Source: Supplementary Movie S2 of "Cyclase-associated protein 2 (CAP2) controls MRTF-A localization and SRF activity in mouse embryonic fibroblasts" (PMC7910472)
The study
The authors make immortalised fibroblast lines from mouse embryos lacking CAP2 (knockout) and from control littermates, and compare their actin, the location of the transcriptional coactivator MRTF-A, and the activity of the transcription factor SRF.

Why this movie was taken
It is the knockout example in a fluorescence recovery after photobleaching (FRAP) test of actin turnover; companion movies show an untreated control cell and a control cell given the drug jasplakinolide. The cell expresses GFP-actin (green), which labels actin. Single panel, confocal, 63x objective with 6x zoom, 35 °C. By the methods, 5 images are taken 2 s apart before bleaching, then a spot 5 µm across in the cytoplasm is bleached with the laser, then 10 images follow 2 s apart and 15 images 5 s apart. The printed clock runs from -10 s to 95 s, so the frame interval changes partway. No scale bar in the frames.

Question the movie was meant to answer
After GFP-actin is bleached in a small region of a cell without CAP2, does the fluorescence there return, how fast, and how completely?

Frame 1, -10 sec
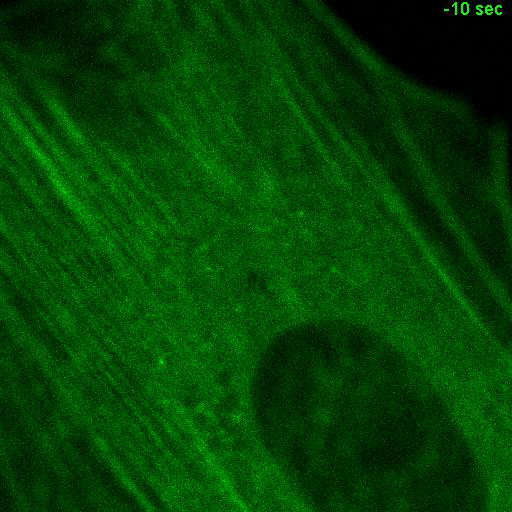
This fibroblast, which lacks CAP2, holds its actin in two exchanging forms: monomers that diffuse through the cytosol and filaments, many bundled by crosslinkers and myosin II into contractile stress fibres. Filaments normally gain subunits mainly at barbed ends and lose them through cofilin-driven severing and pointed-end disassembly. In other work, CAP proteins speed that disassembly and recharge the released ADP-actin with ATP, so losing CAP2 might slow turnover or shift actin toward filaments. Bleaching will test this: free GFP-actin should diffuse back into a 5 µm spot within seconds, whereas filament-bound GFP-actin returns only as subunits exchange or filaments move.

Ten seconds before the bleach, the cell is spread and intact. Roughly parallel stress fibres run along both flanks of the nucleus, consistent with tension along one axis. Between them, the cytoplasm ahead of the nucleus carries a strong, fairly even GFP-actin haze with fainter fibres and a few small puncta; the haze probably combines monomer with filaments too fine to resolve. The nucleus is dimmer, as expected if actin is exported from it, and small dark gaps beside it are probably vesicles or other organelles that exclude actin. One frame cannot reveal turnover or how CAP2 loss alters it, but it sets the unbleached reference.

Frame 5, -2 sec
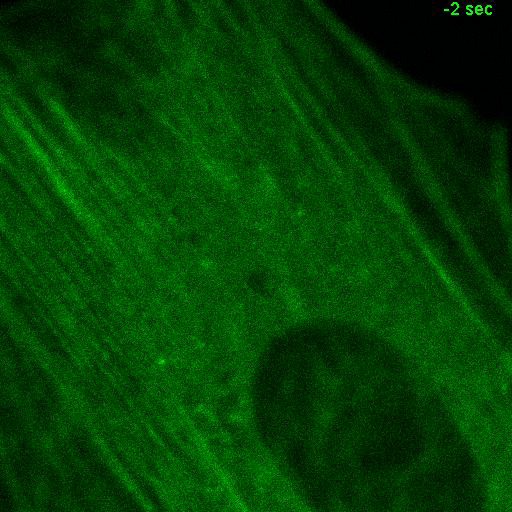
The actin network holds steady over these eight seconds. The stress fibres keep their positions and spacing, the cell edge and nucleus stay put, and the cytoplasmic haze stays evenly spread, so the cell is neither contracting nor remodelling on a visible scale. This does not mean that actin is static: at steady state, subunit gain can balance loss, so a fibre can look unchanged while its molecules are replaced. Only bleaching can separate that from true stability, with or without CAP2.

Two puncta persist in every frame: the brightest, on the stress-fibre side of the nucleus, and a fainter one ahead of the nucleus. Each may be a small actin patch or an actin-coated vesicle. Other faint puncta come and go, but they are too close to the noise, and too easily lost from the thin optical section, to count as assembly or disassembly. With so little drift, cell movement should contribute little to early recovery.

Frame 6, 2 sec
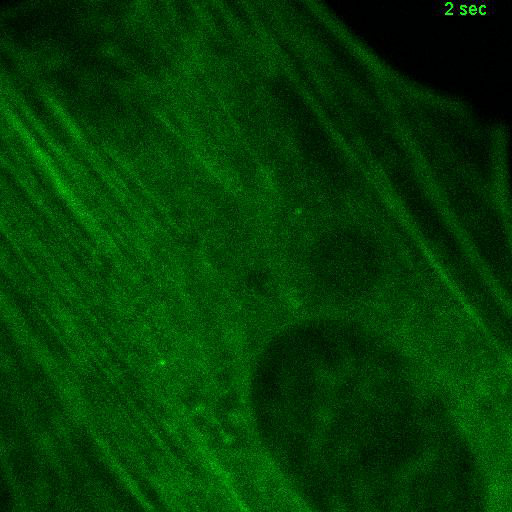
Bleaching has removed fluorescence from two places, though the actin itself should still be there. One is a round patch of cytoplasm between the nuclear tip and the flanking stress fibres. The other, not mentioned in the methods, is a straight strip about 10 µm long laid along an inner stress fibre, whose segment disappears at once while its unbleached neighbour keeps its full contrast. This movie therefore tests diffuse actin and a stress fibre side by side.

By 2 seconds the patch already has about half its former brightness, and it has a soft edge inside a wide dim halo. Incomplete bleaching is unlikely to explain this: in the companion jasplakinolide cell, where filaments are stabilised, the same two shapes stay sharp-edged, and the patch falls to about 2% of its starting brightness. Free monomers should cross 5 µm in about a second, so much bleached and fluorescent actin has probably already mixed and bleached actin has spread into the halo. The remaining dip should be mostly slower actin, in filaments or large complexes.

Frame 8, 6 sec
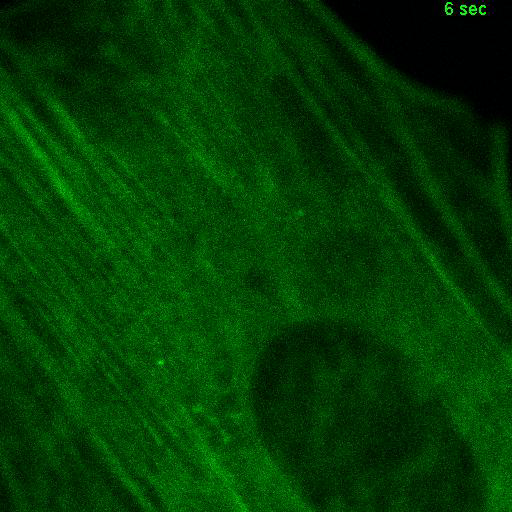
GFP-actin is refilling the bleached patch within seconds, so much of the actin in this part of the CAP2-lacking cell is mobile. The patch rises from about half to nearly two thirds of its original brightness between 2 and 6 seconds, and the halo around it brightens too. It fades as a whole, without fibres sliding in, which fits exchange of molecules rather than transport of intact filaments. The small actin-excluding gap near the nuclear tip stays dark, so blurring alone is an unlikely explanation.

This is slower than expected for freely diffusing monomer. In other cells, even oligomers averaging 13 subunits have been estimated to diffuse at about 5 µm² per second (PMC9252579), fast enough to mix across the patch in about a second. The late-filling fraction is therefore probably subunits turning over in fine, short-lived filaments, or larger fragments that diffuse more slowly.

The bleached stress fibre behaves differently. Some haze returns to its strip, but the fibre does not reappear, so its filaments exchange subunits far more slowly than the cytoplasm does. Only the control can show what CAP2 loss changes.

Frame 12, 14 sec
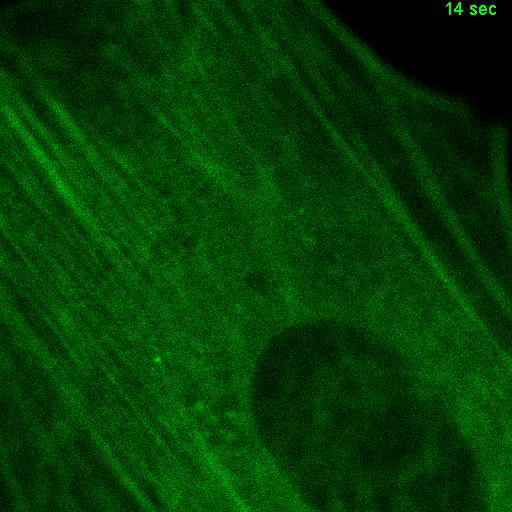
Recovery in this CAP2-lacking cell is slowing but not finished. Corrected for overall dimming, GFP-actin had made a little under half of its later visible return by 6 seconds and makes about three quarters of it by 14 seconds. The shadow between the nuclear tip and the inner stress fibre is now hard to see, yet it remains about 17% dimmer than its surroundings relative to before the bleach. The slowing could mark a second, filament-bound population, but diffusion alone also recovers quickly at first and then with a long tail.

The bleached stress-fibre segment is still missing while its neighbour stays sharp. The cell thus refills the spaces around this fibre without replacing the fibre's subunits, as expected if bundled filaments exchange slowly.

The bright punctum creeps slightly, about 0.3 µm, away from the nucleus while the nucleus stays put, perhaps carried by a vesicle or slow actin flow. This is far too slow to account for the refilling.

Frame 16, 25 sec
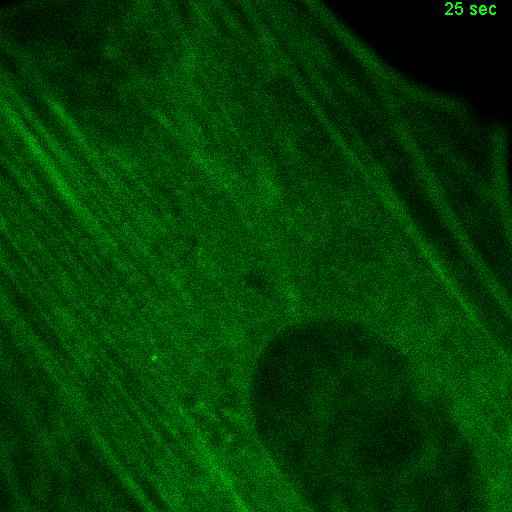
GFP-actin in the bleached cytoplasm has come close to a plateau: between the nuclear tip and the inner stress fibre, the patch gains nothing beyond noise over these 11 seconds. It is hard to pick out by eye, but it still sits about 16% below its surroundings relative to before the bleach. Monomer diffusion has probably run its course, so the deficit most likely marks filaments or large complexes that exchange over tens of seconds or longer. This CAP2-lacking cell has a mostly mobile cytoplasmic pool here and a smaller slow one.

The bleached stress-fibre segment stays absent while neighbouring fibres keep their places and contrast. In other work, actin in stress fibres turns over with a time constant near 5 minutes (PMC9639824), so its absence at 25 seconds is expected and is not by itself an effect of CAP2 loss.

The faint punctum ahead of the nucleus dims almost into the noise by 25 seconds, through disassembly or by leaving the optical section. The bright one shifts only slightly farther from the nucleus.

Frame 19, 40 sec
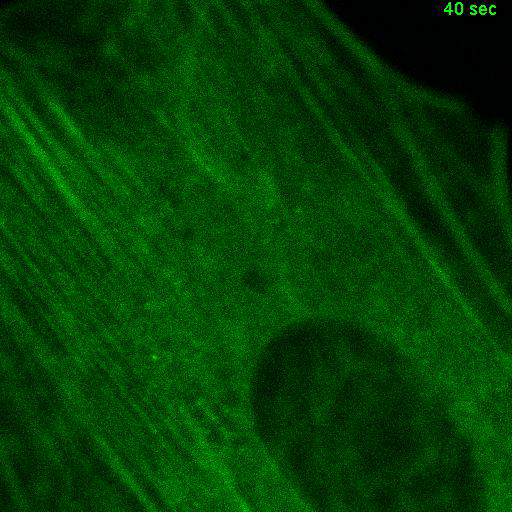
GFP-actin stays near its plateau in this CAP2-lacking cell: from 25 to 40 seconds, the bleached cytoplasm between the nuclear tip and the inner stress fibre gains no more than noise against the surrounding haze and remains about 15% short. The fast, diffusible actin has evidently mixed, and what is still missing must exchange slowly.

The strip along the bleached stress fibre continues to fill, but only with diffuse haze. No bright ridge returns, while the adjacent unbleached fibre stays as sharp as before. The fibre's bleached subunits are presumably still in place; the movie cannot show them, so loss of the fibre itself is not excluded.

The bright punctum now stays put, so its earlier creep was not steady flow. The faint punctum ahead of the nucleus brightens again by 30 seconds in the same place and remains to 40 seconds. It had therefore probably slipped partly out of the optical section rather than disassembled.

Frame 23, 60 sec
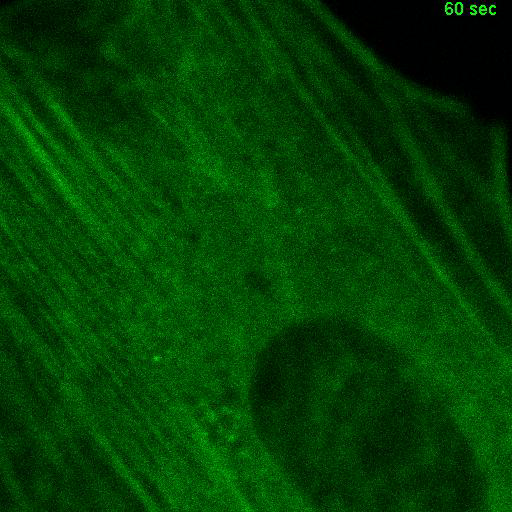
GFP-actin in the bleached cytoplasm of this CAP2-lacking cell changes little: from 40 to 60 seconds the former patch between the nuclear tip and inner stress fibre gains about 2% on its surroundings, within the noise for so short a span. A slow filling could be under way, but this interval alone cannot show it. The bleached stress fibre has not reappeared a minute after bleaching, although haze has returned to its strip and its neighbour is unchanged. Its subunits therefore turn over slowly.

The actin-excluding gaps beside the nucleus change their arrangement between successive 5-second frames while the nucleus and bright punctum barely move, so vesicles or other organelles are probably jostling locally, with some focus change mixed in. Bright spots have bordered these gaps since before the bleach, and the brightest stand out most from 50 to 60 seconds. They could be actin on organelle membranes or cytosol squeezed between organelles; without a membrane marker, the movie cannot decide.

The faint punctum ahead of the nucleus has now lasted 70 seconds, so it is a real structure, not noise.

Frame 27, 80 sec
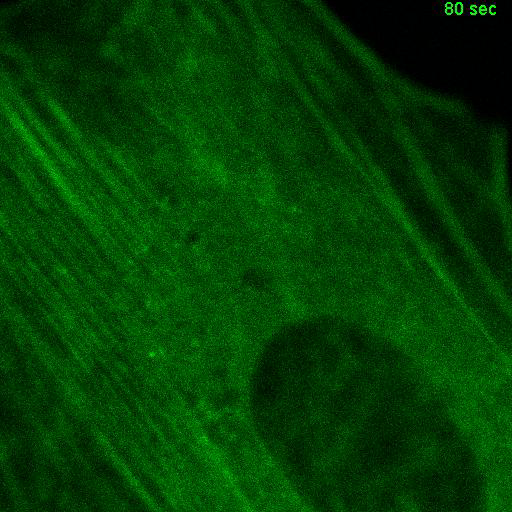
GFP-actin in this CAP2-lacking cell is still slowly returning to the bleached cytoplasm. By 80 seconds the patch has risen from about 16% to about 10% below its surroundings since 25 seconds, a gain larger than the fluctuations of unbleached cytoplasm. This slow phase fits a minority of actin in filaments that exchange over tens of seconds, though large, slowly diffusing complexes are possible. The bleached stress fibre shows no ridge, so its exchange is slower again.

The gaps beside the nucleus keep rearranging, and the bright spots around them have weakened by 80 seconds. That makes long-lived actin coats less likely. Farther ahead of the nucleus, a small gap that was shallow before deepens until 75 seconds, probably a vesicle settling into the optical section.

The bright punctum moves about 0.4 µm farther from the nucleus between 65 and 75 seconds, and a dimmer companion is distinct beside it at 70 and 80 seconds. The faint punctum also shifts by about 0.4 µm, while the nuclear outline and cell edge barely move. Whole-cell drift is thus unlikely; separate vesicle movements or local flow are likelier.

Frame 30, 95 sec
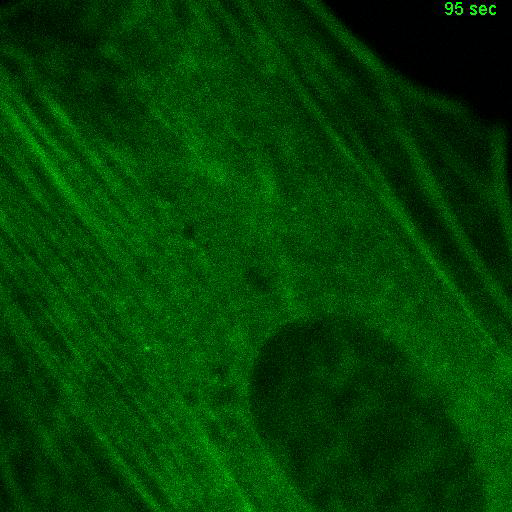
GFP-actin ends the record with the bleached cytoplasm almost level: from 80 to 95 seconds the former patch holds steady, about 10% below its surroundings relative to before the bleach. In this CAP2-lacking cell, then, about half the patch's brightness was back by 2 seconds, the next large share came by 14 seconds, and a small slow share followed. That fits cytoplasmic actin that is mostly mobile, with a minor pool exchanging over tens of seconds or longer. The bleached stress-fibre segment has not reappeared after 95 seconds, although haze has refilled its strip and its neighbour is intact, so fibre actin is far more stable than cytoplasmic actin. One cell cannot show whether CAP2 loss changes either.

The bright punctum keeps its dimmer companion until 90 seconds, then steps about 0.6 µm away from the nucleus by 95 seconds, when the companion is no longer clear. The nucleus and faint punctum barely move. The small gap ahead of the nucleus also creeps outward. Short vesicle movements are likelier than drift of the cell. The gaps beside the nucleus keep rearranging, consistent with continuing organelle traffic.

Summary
This CAP2-lacking fibroblast holds actin as diffusing monomer and filaments that exchange subunits, with stress fibres flanking a cytoplasm rich in diffuse GFP-actin. From -10 to -2 s the network kept its layout. Bleaching then marked two regions: a round patch of cytoplasm between the nuclear tip and inner stress fibre, and a strip about 10 µm long along an inner stress fibre. At 2 s the patch was soft-edged, about half its former brightness, and surrounded by a dim halo, because much bleached and fluorescent actin had probably already mixed. GFP-actin filled the patch further, quickly to about 14 s and then slowly to about 80 s, without fibres sliding in, so molecular exchange explains the refilling better than filament transport. Haze returned to the strip, but the bleached fibre never reappeared while its neighbour stayed sharp. Cytoplasmic actin was thus mostly mobile and fibre actin stable over 95 s. Meanwhile, actin-excluding gaps beside the nucleus rearranged, probably as organelles moved.

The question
Largely answered for this cell. Fluorescence returns: relative to before the bleach and corrected for overall dimming, the patch stands at about 52% at 2 s, 67% at 6 s, 78% at 14 s, 80% at 25 s and 85% at 95 s. About 44% of the visible rise comes by 6 s and 77% by 14 s. The patch ends about 10% below its own surroundings, so recovery is large but incomplete. Bleaching was probably near complete at first, because the same spot in the jasplakinolide cell fell to about 2% and stayed dark; about half the recovery therefore happened before the first image. The stress fibre shows no recovery as a fibre, which fits turnover near 5 minutes reported elsewhere (PMC9639824). In the companion control cell the patch reaches a similar level, with 36% of its rise by 6 s and 62% by 14 s. One cell each cannot show what CAP2 loss changes; traces from many are needed.

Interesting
First, the patch and the fibre, bleached together, recover very differently: the cytoplasm mostly refills while the fibre's bright ridge stays absent. Confidence in the difference is high. Stable subunits are the likely cause, but laser damage to the fibre is possible; a second filament marker and recordings of 10 to 15 minutes in both genotypes would test this.

Second, the bright punctum moves away from the nucleus in bouts: a creep by 25 s, a shift of about 0.4 µm between 65 and 75 s, and a step of about 0.6 µm by 95 s. A dimmer companion is distinct beside it at 70 s and again from 80 to 90 s. An actin-bearing vesicle or a patch carried by local flow could do this. I am confident of the movement but not its cause; vesicle markers and motor or microtubule inhibitors would test it.

Third, the gap near the nuclear tip persists for the whole movie while the gaps beside the nucleus rearrange. It may be a tethered organelle or a large inclusion. The persistence is clear, the identity unknown; lysosome, mitochondrial and lipid-droplet dyes could identify it.

